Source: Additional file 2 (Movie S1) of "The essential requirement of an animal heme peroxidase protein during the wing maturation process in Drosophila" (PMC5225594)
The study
The authors study Cysu, a Drosophila gene encoding an animal heme peroxidase, and ask what it does in the wings of adult flies. They use an insertion mutant, RNAi knockdown, staining of wing cells and time-lapse imaging of whole flies.

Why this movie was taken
It is the wild-type control, to be compared with a matching movie of a Cysu mutant. It follows the wings of an adult fly in the period after eclosion (emergence from the pupal case). According to the methods, movies of whole flies were taken with a colour camera on a stereomicroscope. It is a single view of a whole fly with black bars at the sides; no fluorescent marker is mentioned. The exact wild-type strain, frame interval, total duration and scale are not stated, and no clock or scale bar is visible in the first and last frames. Many frames in the file are repeats, so playback time is not a guide to real time.

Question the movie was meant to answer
What happens to the shape, size and position of the wings of a wild-type fly after eclosion, and in what sequence?

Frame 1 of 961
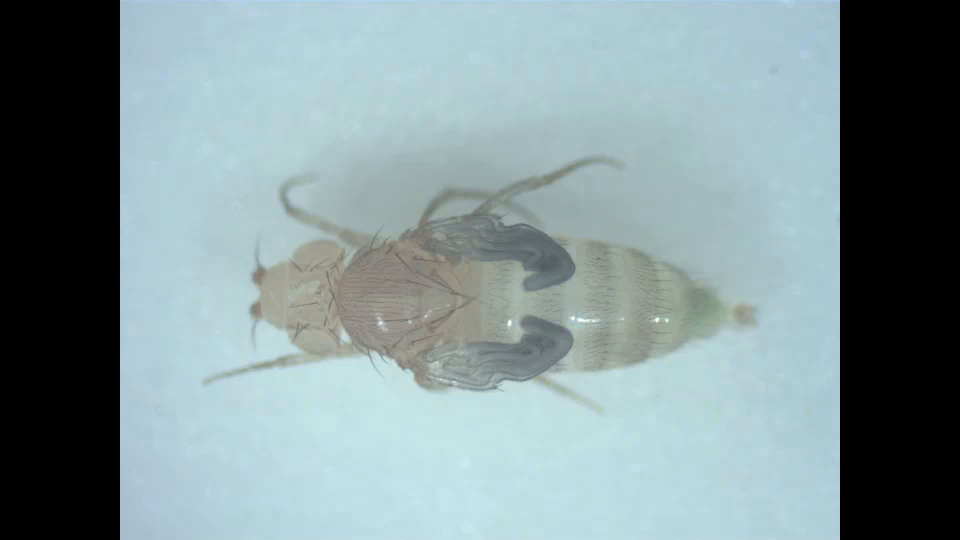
This newly emerged fly still carries its wings as compact, pleated pads, so expansion has barely begun, if at all. Each wing is a flat sac of dorsal and ventral epithelium covered by cuticle and crossed by veins, folded to fit the pupal case. The pads reach only partway along the abdomen, with lengthwise pleats near the hinge and tips bent inward toward the midline. Their darkness probably comes from overlapping layers and densely packed wing hairs.

The pale, weakly pigmented body cuticle and long abdomen fit a fly soon after eclosion, and the greenish material near the abdominal tip is probably meconium, pupal gut waste. The pale eyes suggest a *white*-type background rather than immaturity, since eye pigment normally forms in the pupa.

In other work, the hormone bursicon coordinates expansion and tanning: it acts through the nervous system, which makes the abdomen contract and pump hemolymph into the wings (PMC7029472). The epithelial cells then die or detach and are cleared, while the two cuticle sheets bond within an hour or so of expansion. Cysu is thought to use hydrogen peroxide made by the enzyme Duox to crosslink wing proteins and help that bonding (PMC4654585). This control will set the normal sequence of unfolding, flattening and final positioning against which the mutant is judged.

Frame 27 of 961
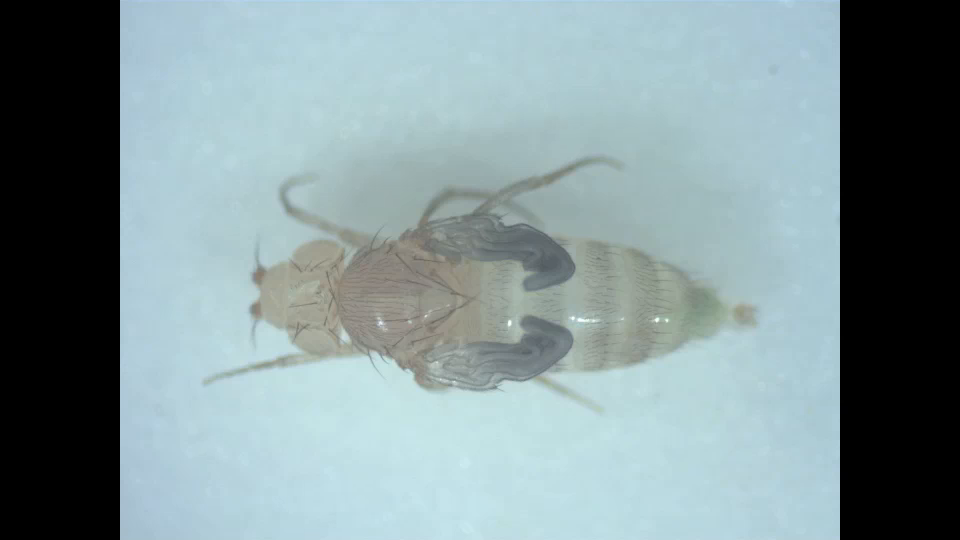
The fly has not visibly changed: both wings remain folded pads with bent tips, the abdomen keeps its length and outline, and the greenish material near its tip has not moved. Even the legs and antennae hold exactly the same pose. Because the file repeats many frames, this stillness may represent little or no real time, so it cannot be read as a measured pause before expansion or as evidence that bursicon has not yet been released. The interval shows no sign of the abdominal contraction or wing filling that would mark hemolymph being pumped into the wings, and it simply confirms the folded starting state.

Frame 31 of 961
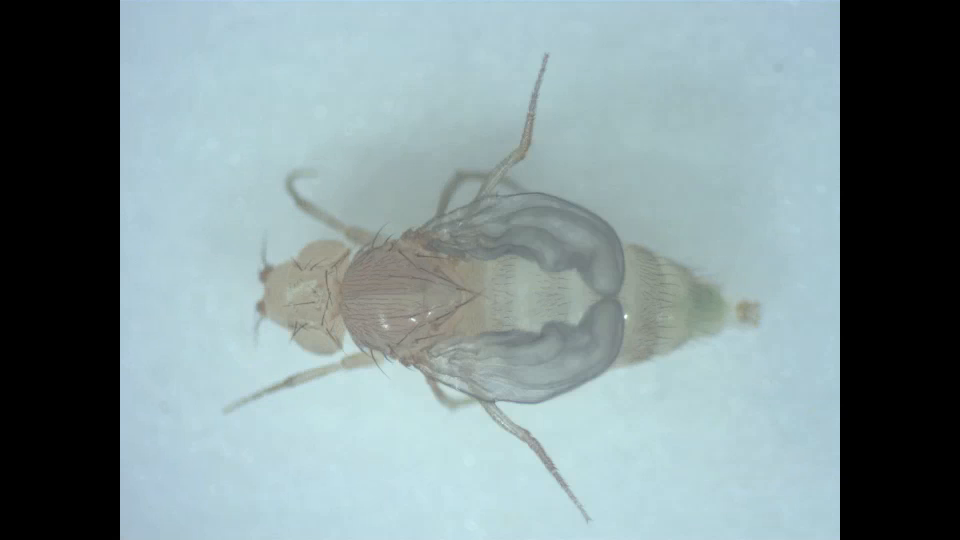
Wing expansion is now well under way: both wings have broadened and lengthened together, and their leading margins bow outward in smooth curves. Their reach behind the thorax rises from about 0.7 to about 1.0 thorax lengths. Such matched inflation fits a shared pressure source, probably hemolymph forced from the body into the sacs between dorsal and ventral surfaces, though the abdomen shows no clear contraction here.

Opening is uneven within each wing. The region near the hinge and along the leading margin has smoothed into a thin, translucent sheet, while the trailing side still has rounded, wavy folds and the distal wing remains bent inward, so the two now meet over the midline. The pads also turn paler as layers unfold and, probably, as epithelial cells flatten and space their hairs farther apart. In other work, wing expansion needs the bursicon receptor in the nervous system, which drives abdominal pumping (PMC7029472); whether bursicon also softens the wing cuticle directly cannot be judged here.

The hindlegs have moved outward, so the fly is active. The few frames separating these states cannot give a rate.

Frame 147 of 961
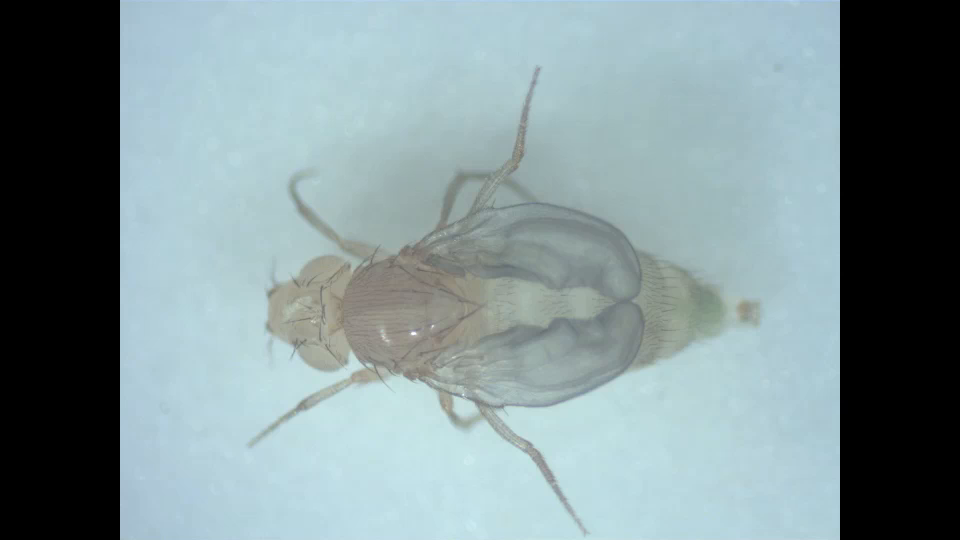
Both wings keep expanding, but now mainly by lengthening and opening their remaining folds. Their distal ends reach farther back over the abdomen while the leading margins bow outward slightly less, turning each wing from a rounded pouch toward a longer blade. The trailing folds have broadened and softened, so less of the abdomen shows between the wings. Stored folded area is probably being paid out under continuing hemolymph pressure, with epithelial cell flattening adding to it, though cells cannot be resolved here.

The distal wing is still bent inward and the two wings still meet at the midline, so the tip lags behind the smooth base and leading side. Stronger veins and shorter hydraulic paths near the hinge might explain this order.

The abdomen shows no clear shortening, so these frames do not reveal the pump itself. The head tilts and a foreleg shifts, but the fly otherwise holds its stance. The change builds gradually and symmetrically, consistent with sustained shared pressure.

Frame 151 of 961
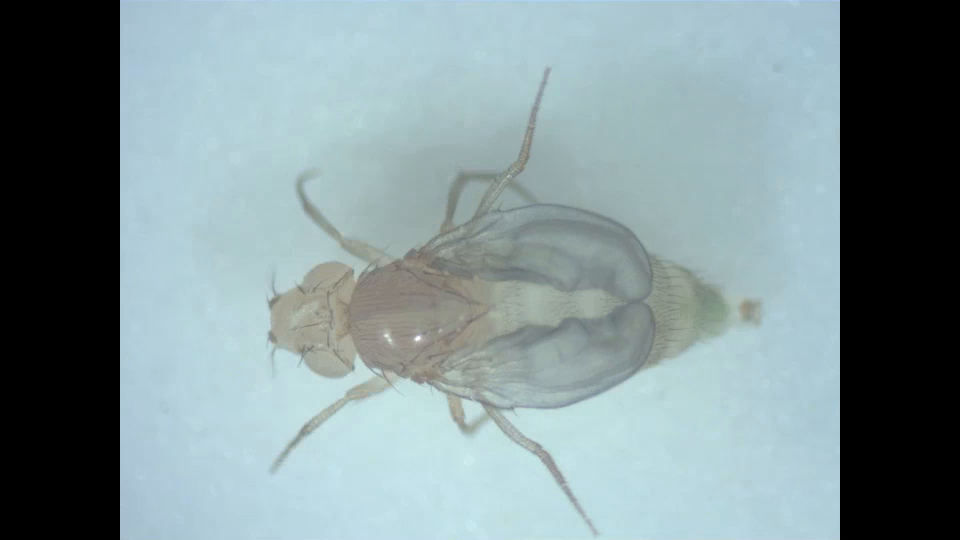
The fly shifts its body backward over the substrate while its wings lengthen by only a small further amount. The thorax, wings and hindlegs move back together while the substrate stays put, one foreleg is repositioned, and the head turns to show more of both antennae. At least half of the wing tips' apparent advance along the abdomen is carried by this movement. The remainder, about 3% of a thorax length, is true lengthening, only slightly smaller than the previous gains, so expansion probably continues without a stall. The distal ends remain bent to the midline and the trailing folds keep their rounded pattern, so stored wing area is still waiting to be paid out.

The rear of the abdomen moves back less than the thorax, so the abdomen looks marginally shorter. That could be a weak abdominal contraction, which in other work helps raise hemolymph pressure, but a slight downward curl would look the same from above. The persistent folds suggest the wing is still pliable and that its two surfaces are not yet bonded into a flat blade.

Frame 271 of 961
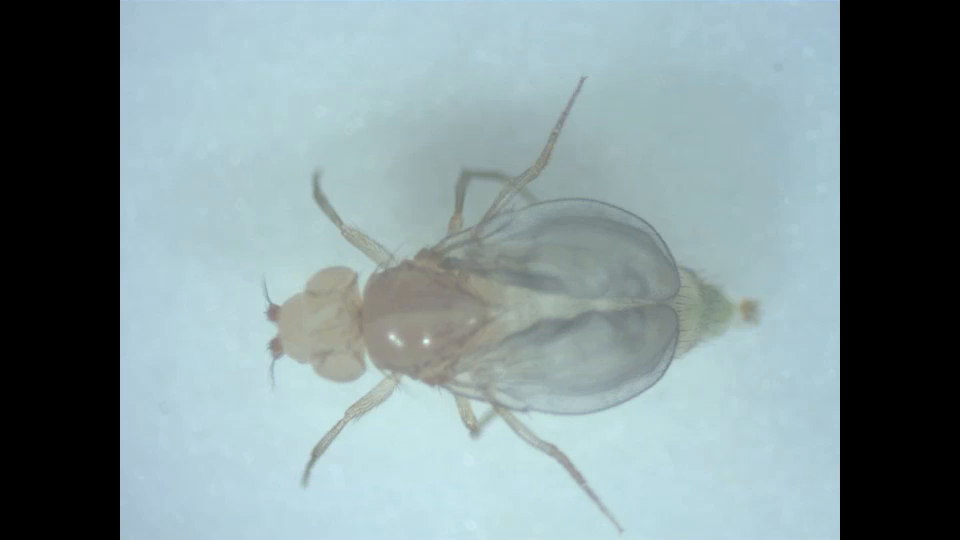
The wings keep growing, lengthening and broadening together as more stored area is released. Their distal ends travel back farther than the thorax does, so body movement explains only part of the advance. The trailing folds gradually flatten and spread toward the midline, narrowing the strip of abdomen visible between the wings, while a smooth translucent rim widens along the leading and distal margins. Continued hemolymph pressure acting on still-extensible cuticle is the likely cause. The blunt, rounded ends meeting over the abdomen suggest that the distal wing remains tucked under.

The thorax backs toward an abdominal tip that stays almost fixed, so the apparent abdominal shortening grows. This strengthens the case for sustained contraction helping to drive hemolymph forward, but arching or downward curling remains possible: the thoracic and head bristles blur while the antennae sharpen, which suggests a change of height or tilt. That focus change also means the smoother-looking thorax is not evidence of cuticle maturation.

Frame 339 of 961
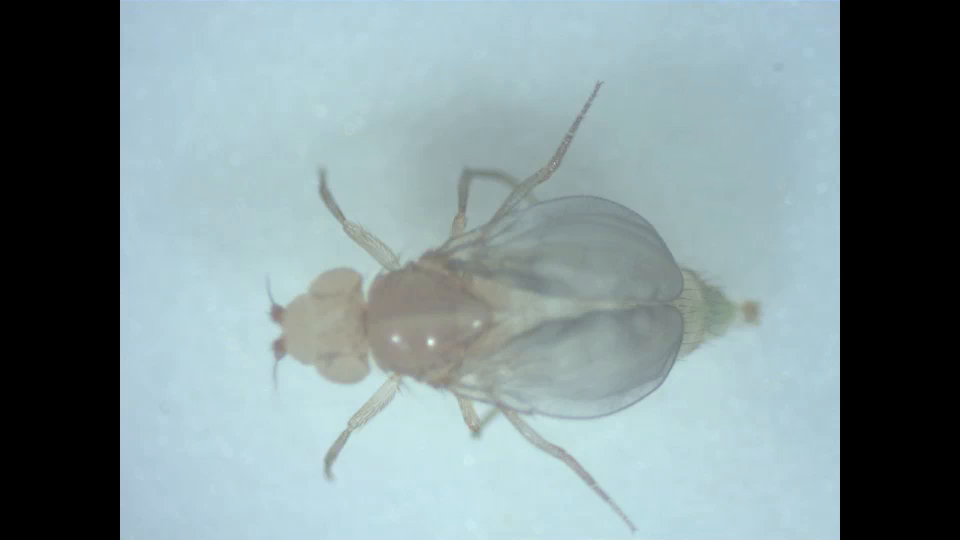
The wings now mostly smooth and broaden slightly, with little further lengthening. Their distal ends move back only about as far as the thorax, so body movement accounts for that advance, whereas the leading margins bow outward on both sides. The deep folds inside each wing fade into a more even sheet, and the pale rim along the distal and leading margins loses its sharp inner border. Probably hemolymph pressure is pressing creases flat and the tucked distal layer is spreading beneath the visible surface, redistributing wing area before it can add length.

The blunt ends still meet over the abdomen, so the tips have not swung out. Persistent trailing folds suggest that bonding of the two surfaces is not complete, although fading creases alone cannot show bonding.

The fly draws its forelegs back and shifts slightly backward while the abdominal tip barely moves, extending the apparent shortening without resolving contraction from curling.

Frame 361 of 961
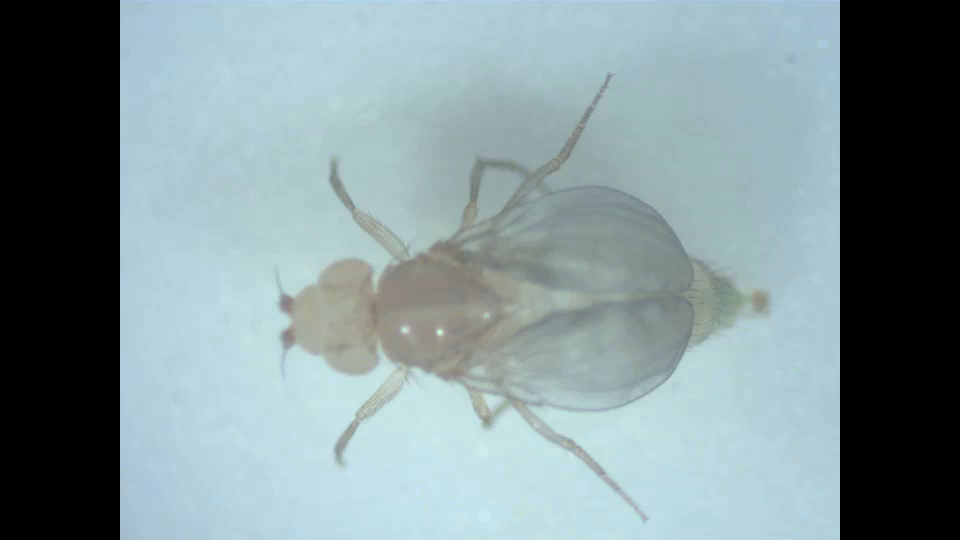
The fly and its wings do not visibly change over this interval. The legs hold the same pose, and the head, thorax, wing ends and abdominal tip are all displaced together by the same small amount. Marks on the substrate shift with them, so the dish or camera moved and the fly did not walk.

Relative to the body, the wings gain no clear length or width. Their blunt ends still meet over the abdomen with the distal part apparently tucked under, and the trailing folds remain. The abdomen keeps its length, so the earlier apparent shortening has neither progressed nor relaxed. If that shortening was contraction, it is probably being held, keeping hemolymph pressure on the partly filled wings, but pressure cannot be seen here. With repeated frames in the file, this stillness cannot be read as a real pause in expansion or as the cuticle stiffening.

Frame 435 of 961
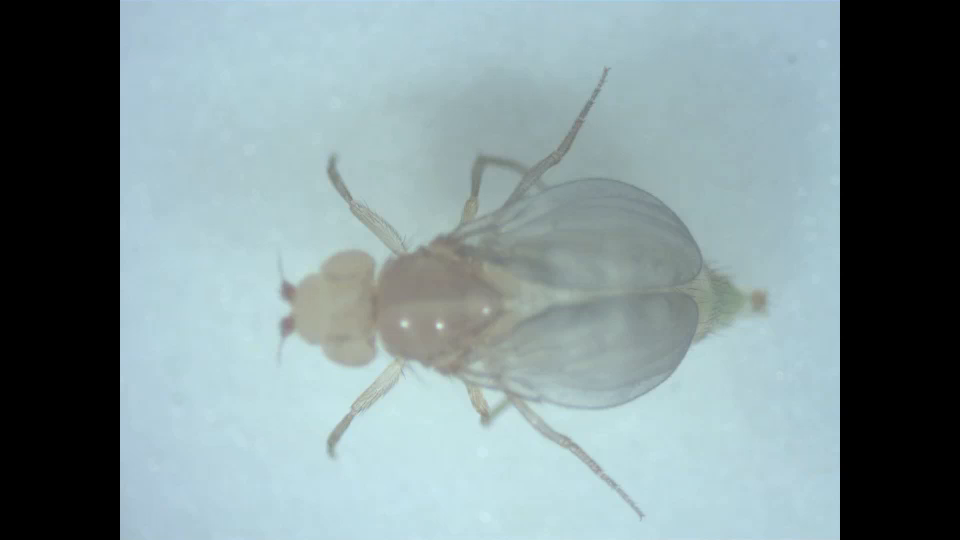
The wings start to lengthen again, modestly and in small successive steps, and broaden a little, while their ends become less blunt. The thorax barely moves lengthwise, so the extra reach over the rear abdomen is real wing growth. It covers tergite bristles that were exposed before. Continued hemolymph pressure is probably drawing out the tucked distal area, although the tips have not swung free.

The inner sides of the wings also straighten and close in, reducing the bare abdomen between them to a narrow strip. Trailing folds persist but are shallower, and lengthwise lines, probably veins, show more clearly through the thinner sheet. One wing now reaches slightly farther than its partner. Small differences in fold release or resistance could cause this even under shared pressure, but a slight sideways pivot of the head and thorax could exaggerate it.

The abdomen shows no new clear shortening, so further filling may rely on pressure already being held. Nothing here shows bonding of the two surfaces.

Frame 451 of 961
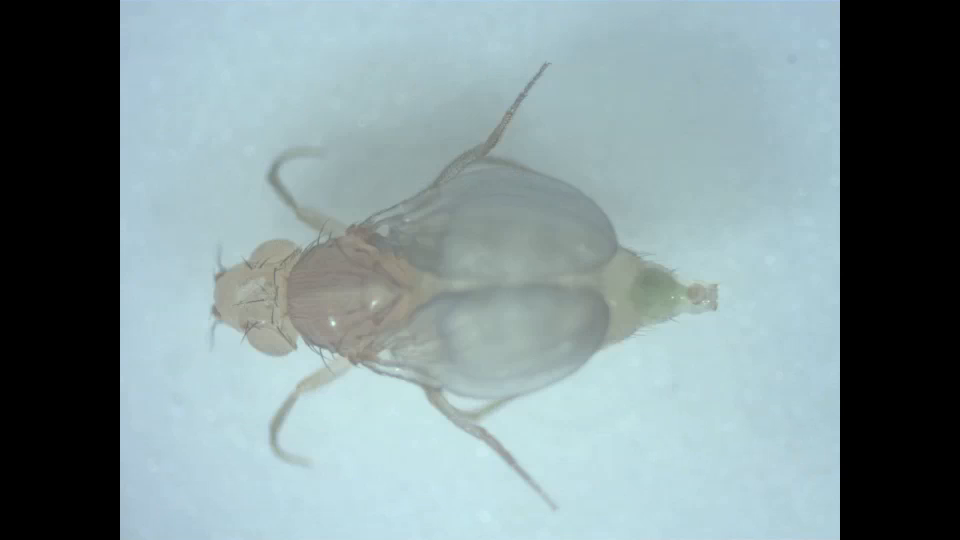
The fly walks forward and changes posture, while wing expansion makes little net progress. The body and legs advance over a fixed mark on the substrate and the forelegs flex. The wings travel with the thorax, keeping almost the same reach and overall width relative to it.

The abdominal tip advances less than the thorax, so the abdomen looks longer again and bristly rear tergites reappear behind the wings. The apparent shortening that had built up step by step is therefore reversible. Relaxed contraction or uncurling could explain this, but sharp head and thoracic bristles with less visible antennae also indicate a body tilt.

Each distal wing now looks like a smooth, pillow-like sac with a rounded inner border. Hemolymph is probably holding the two surfaces apart, or the border marks the tucked distal layer. The ends remain blunt, and nothing indicates flattening or bonding.

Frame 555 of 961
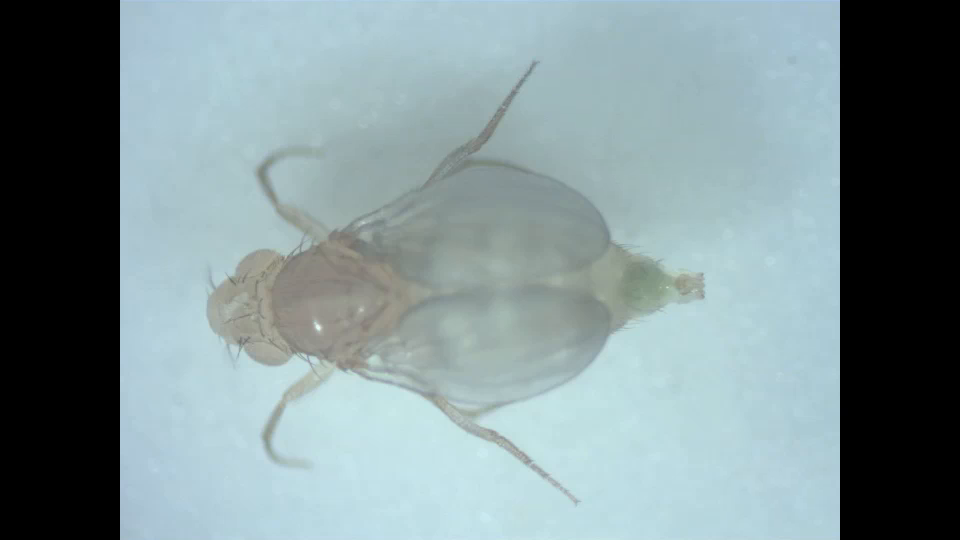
The wings resume modest expansion, spreading and reaching slightly farther back relative to the thorax while the fly eases forward. The thorax and abdominal tip advance by similar amounts, so this added reach is good evidence of wing extension. The leading margins also bow farther outward, especially on the wing that had lagged, and that wing now reaches about as far as its partner. The fly's slight pivot accounts for some of this catch-up, but probably not all of it.

Inside both wings, the sharp-edged pillow-like borders soften and the remaining creases fade. Continued hemolymph filling is probably spreading stored folds through still-pliable cuticle, allowing the slower wing to catch up under shared pressure. The ends remain blunt, so the tucked distal part has not visibly swung free, and the smoother surface does not show bonding.

The head turns and a hindleg moves outward late in the interval. The abdomen shows no large new contraction.

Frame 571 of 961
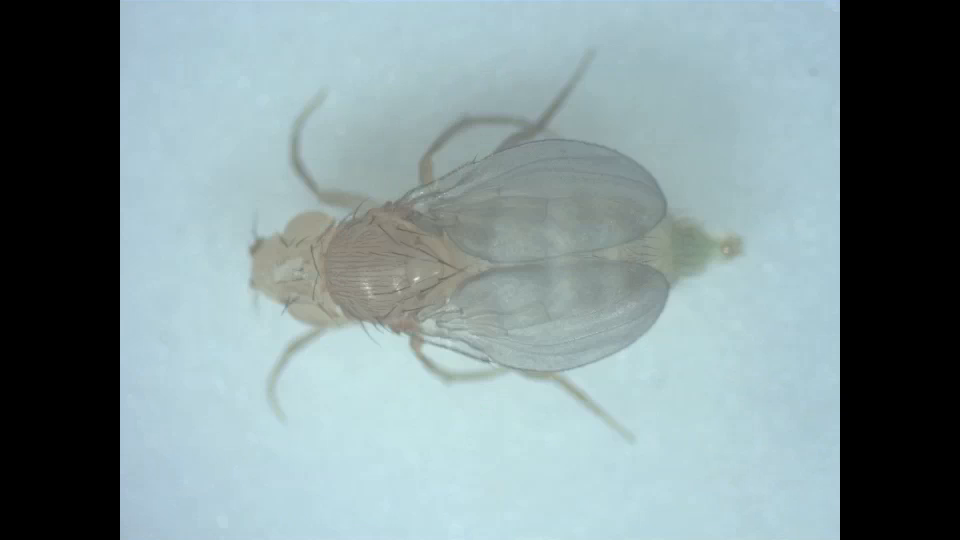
The fly mainly changes posture, and its wings gain little size. The wing ends move back about as far as the front of the thorax, and the span across both wings does not increase, so hemolymph filling has added no clear reach. The middle legs now show beside the wings, so the stance has changed.

The wings look thinner and more blade-like, with crisp veins and a faint corrugated surface, and their rear ends part slightly at the midline. Some flattening is possible, but sharper thoracic bristles and blurrier legs show that focus has moved toward the upper body, which could expose this detail by itself. Fine pleats persist near the hinge and the ends stay rounded, so unfolding is probably incomplete; I would not infer bonding.

The abdominal tip moves back less than the thorax, so the abdomen again looks shorter. This repeated, reversible shortening fits intermittent pumping contraction, although the blurred tip could equally mean it curled downward.

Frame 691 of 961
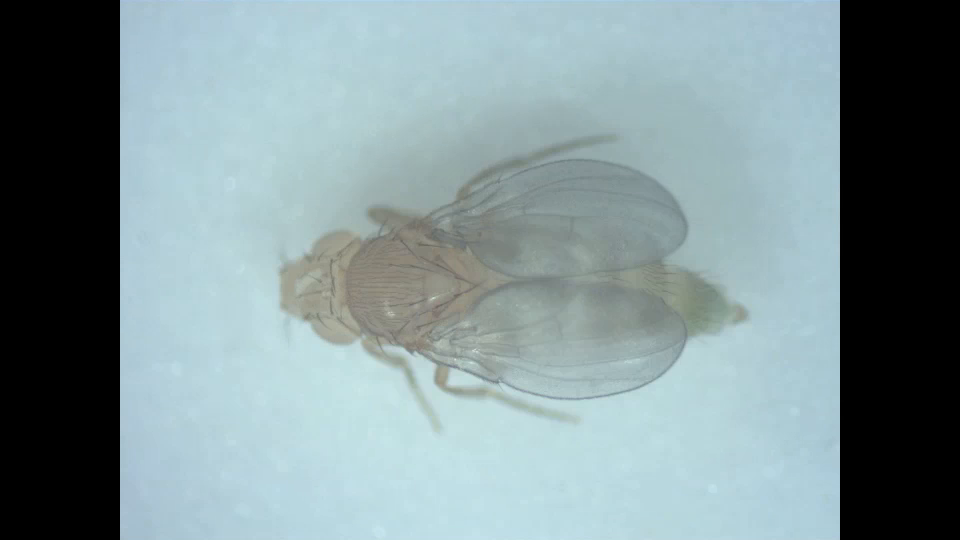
The fly repeatedly shortens and extends its abdomen while the wings change position more than size. Twice the thorax moves back as the abdominal tip moves slightly forward, cutting the distance between thorax front and abdominal tip by about a tenth, with full recovery in between and partial recovery after the second shortening. This repetition strengthens the case for muscle contractions pumping hemolymph, which in other work the nervous system drives to fill the wings (PMC7029472). Downward curling would look similar from above, and with each state caught only once the rhythm and the true number of cycles stay unknown. The wings keep almost the same reach relative to the thorax through both cycles, so the pulses probably maintain pressure or flatten tissue here rather than lengthen the blades.

Late in the interval the wings swing apart and then partly close, leaving more abdomen exposed between them. The blades do not clearly widen, so the larger span comes mainly from hinge movement or body tilt. Veins and the abdomen show clearly through the thin sheets, but the ends remain rounded and short of the abdominal tip, so final extension is not complete.

The fly pulls its forelegs inward. Its cuticle shows no lasting darkening that would indicate tanning.

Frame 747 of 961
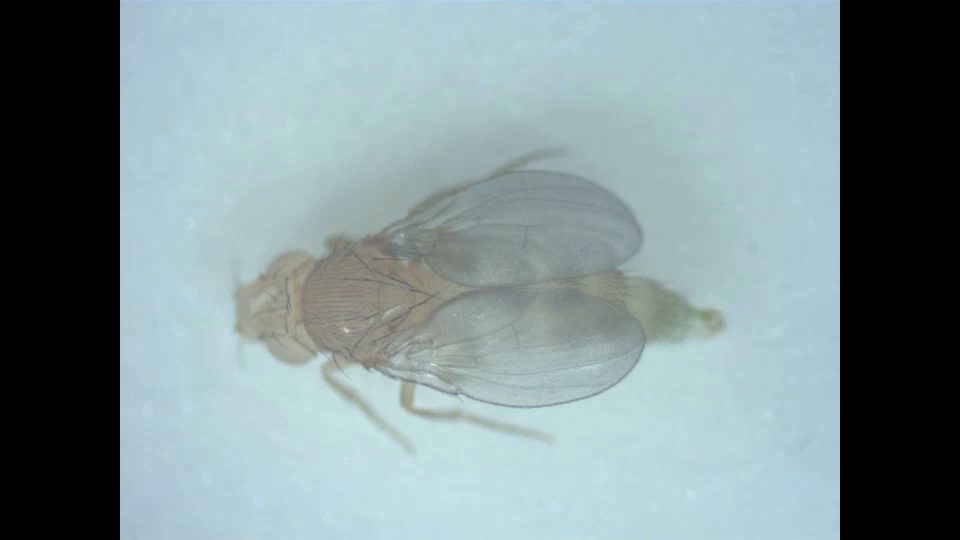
The fly re-extends its abdomen while its wings hold their size. The thorax and wing ends move forward by almost the same distance, but the abdominal tip follows only about half as far, exposing more rear abdomen and a narrower, clearer tip. This reverses the earlier shortening, as relaxation between pumping contractions would, although uncurling or a change of tilt could contribute. The wings neither shrink nor fold back as the abdomen lengthens. They probably keep area already gained because the cuticle has stretched, or because hemolymph remains trapped under pressure.

The change is caught as a single step, so its duration is unknown. The thorax advances past the two legs on one side, which keep their pose, while a leg on the other side is drawn under the body.

The inner, trailing sides of the wings lie over the abdomen, and their paler and darker patches could simply be the body seen through them, so they do not establish trapped fluid. Fine pleats near the hinge and rounded ends suggest that flattening is still incomplete, and the body cuticle shows no clear tanning.

